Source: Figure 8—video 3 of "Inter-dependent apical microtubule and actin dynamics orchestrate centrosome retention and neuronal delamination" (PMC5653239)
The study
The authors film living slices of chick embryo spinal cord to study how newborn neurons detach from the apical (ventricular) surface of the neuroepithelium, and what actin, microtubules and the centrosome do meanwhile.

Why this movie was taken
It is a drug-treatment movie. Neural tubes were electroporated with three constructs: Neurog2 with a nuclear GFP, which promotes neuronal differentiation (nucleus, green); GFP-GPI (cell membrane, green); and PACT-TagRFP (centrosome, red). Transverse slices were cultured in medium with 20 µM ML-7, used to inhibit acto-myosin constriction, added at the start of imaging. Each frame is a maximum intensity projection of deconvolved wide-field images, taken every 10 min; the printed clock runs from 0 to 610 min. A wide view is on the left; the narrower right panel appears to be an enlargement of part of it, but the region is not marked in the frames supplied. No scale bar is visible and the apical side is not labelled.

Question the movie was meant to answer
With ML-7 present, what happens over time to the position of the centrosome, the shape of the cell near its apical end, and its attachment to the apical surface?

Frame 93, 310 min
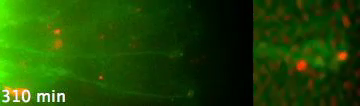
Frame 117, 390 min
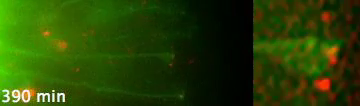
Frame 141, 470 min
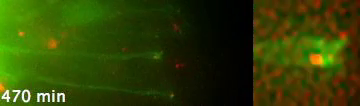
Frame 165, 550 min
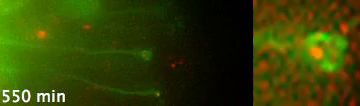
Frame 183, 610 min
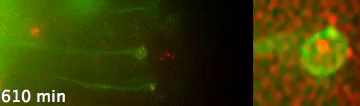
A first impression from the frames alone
The centrosome leaves the apical edge after the endfoot widens, then wanders inside the bulb. The PACT-TagRFP spot stays at the apical edge while the endfoot broadens (310-390 min). It lies on the basal side of the brightest membrane by 450-470 min, near the bulb edge at 540, basal again at 550-570, and near the middle by 590-610 min. Widening therefore comes before relocation here, and relocation happens without a visible neck. Inference: the centrosome loses its anchorage to the apical membrane but still cannot enter the process, so release from the membrane and withdrawal may be separable steps. Bulb rotation in projection could mimic part of this.

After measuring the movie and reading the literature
Centrosome drifts inside swollen cell tip under ML-7
In one of two followed cells in an ML-7-treated chick spinal cord slice, the centrosome stayed at the cell's inner tip for about 6.5 hours, then twice moved a few micrometres inward and partly back inside the swollen tip, with no visible pinching.

Limits first: this is 1 of 2 followed cells in 1 movie. The tests that would decide the mechanism (3D, membrane or cilium marker, constriction marker, more ML-7 cells past 6 h) cannot be run on these files.

Newborn chick spinal neurons normally pinch their apical tip, pass the centrosome basally through the narrowing, and shed the tip. The source paper links that passage to acto-myosin constriction. Here ML-7 should block the pinch.

The observation is there. The upper cell's centrosome lies 1.9-3.5 px from its apical edge at 300-410 min, 5.4-7.8 px at 420-480, 4.0 at 540, 7.5-10.3 at 550-570 and about 5 at the end. The enlarged panel gives the same sequence. The lower cell's gap is 2.0-3.6 px from 400 min, although 4.5-5.8 px at 300-310. Against that neighbour, the two outward moves (9.0 and 10.3 px) exceed the shift of the edge (3.1 and 3.9 px). The first return is weaker evidence: 6.6 of its 10.8 px is shared by the edges. Relative to its own edge the spot moves about 5-6 px, roughly 2.5-3 um with an uncertain scale.

Two parts of the first reader's account weaken. Widening leads relocation by one to three images in one measure and not at all in the other. "Wandering" is two excursions in one cell; the bulb also lengthens at 560-590 min, adding to the second.

The simplest reading is that an unconstricted endfoot swells and its centrosome is no longer held at the apical edge, yet does not enter the process. That loss of hold is inferred. In-plane turning is disfavoured by eye; tilt or infolding with the centrosome still on membrane is not excluded, and a bright membrane band often lies beside the spot. Toxicity and waning drug also remain.

None of 5 other movies combines ML-7 with a centrosome marker. Normal movement goes with a neck or shed particle.

Fig. 8C shows this cell to 6 h with the centrosome at the tip, and the text scores 5/31 ML-7 cells as progressing within 6 h. The movement starts at 400-420 min and is not described in what I read. Of papers opened, the source is nearest; enlarged endfeet without constriction are known. Two likely precedents could not be opened. What remains is a modest single-cell case, and a caution that the centrosome can move after the scoring window.

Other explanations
1. Tilt, infolding or lengthening of the bulb with the centrosome still on a membrane patch (about 25%). For: projection; bright GPI band beside the spot at 400-510 min; elongation at 560-590. Against: process and corner keep their sides by eye. GFP percentile at the spot is 0.44-0.99, which decides nothing. Not excluded.

2. Delayed ordinary basal translocation, perhaps as the drug weakens (about 12%). For: begins after the paper's 6 h window; 5/31 ML-7 cells did progress within it. Against: no neck or shed particle, and the spot comes back.

3. Late drug or light toxicity (about 10%). For: late onset, rounding bulb. Against: process intact, lower cell compact. No viability marker.

4. Measurement or identity error (about 3%). For: seeds placed by eye; other red spots pass at 260-420 min; red signal broken at 430-440. Against: wide panel and inset agree, and a single bright spot persists in the bulb from 450 min.

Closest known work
Nearest opened: PMC5653239 (source; passages and figures opened). Same: this cell and drug, centrosome at the tip to 6 h, normal translocation after constriction. What is left as new: in 1 of 2 cells, a later reversible shift with no visible neck.

PMC5945229 (passages opened): blocking Shroom-ROCK2 enlarges the apical area of Neurog2 cells; no centrosome tracking in the passages seen.

PMC3711042 (passages opened): cites earlier work on unstable centrosome position in Pax6-mutant rat progenitors, but reports that most centrosomes stayed apical after ninein knockdown; cycling cells, no myosin inhibitor in the passages seen.

PMC7252506 (passages opened): cilium remodelling around abscission in chick; no myosin inhibition in the passages seen.

PMC7892903 (review, passages opened): constriction, abscission, apical microtubules.

PMC8995095 (passages opened): no match.

PMC4066580 (Das and Storey 2014) and PMC7138347 (Shao et al. 2020, centrosome anchoring) could not be opened; either may hold a closer precedent.

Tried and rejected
- In-plane rotation of the whole bulb as sole cause: disfavoured by eye only.
- Membrane ballooning past a still centrosome: rejected as sole cause of the outward moves (9.0 against 3.1 px and 10.3 against 3.9 px), but edges share 6.6 of 10.8 px of the first return.
- Red dot at the bulb's upper corner as a shed remnant: rejected, since a dot lies there from 280 min outside GFP.
- GFP at the spot as a test of attachment: uninformative.
- Widening before relocation: one width measure for, one against.
- First automatic wide-panel search: wrong red pixels in several images from 270 to 360 min, replaced by seeded tracking from 300 min.
- Tissue edge from a green threshold: too blurred to prove apical attachment.

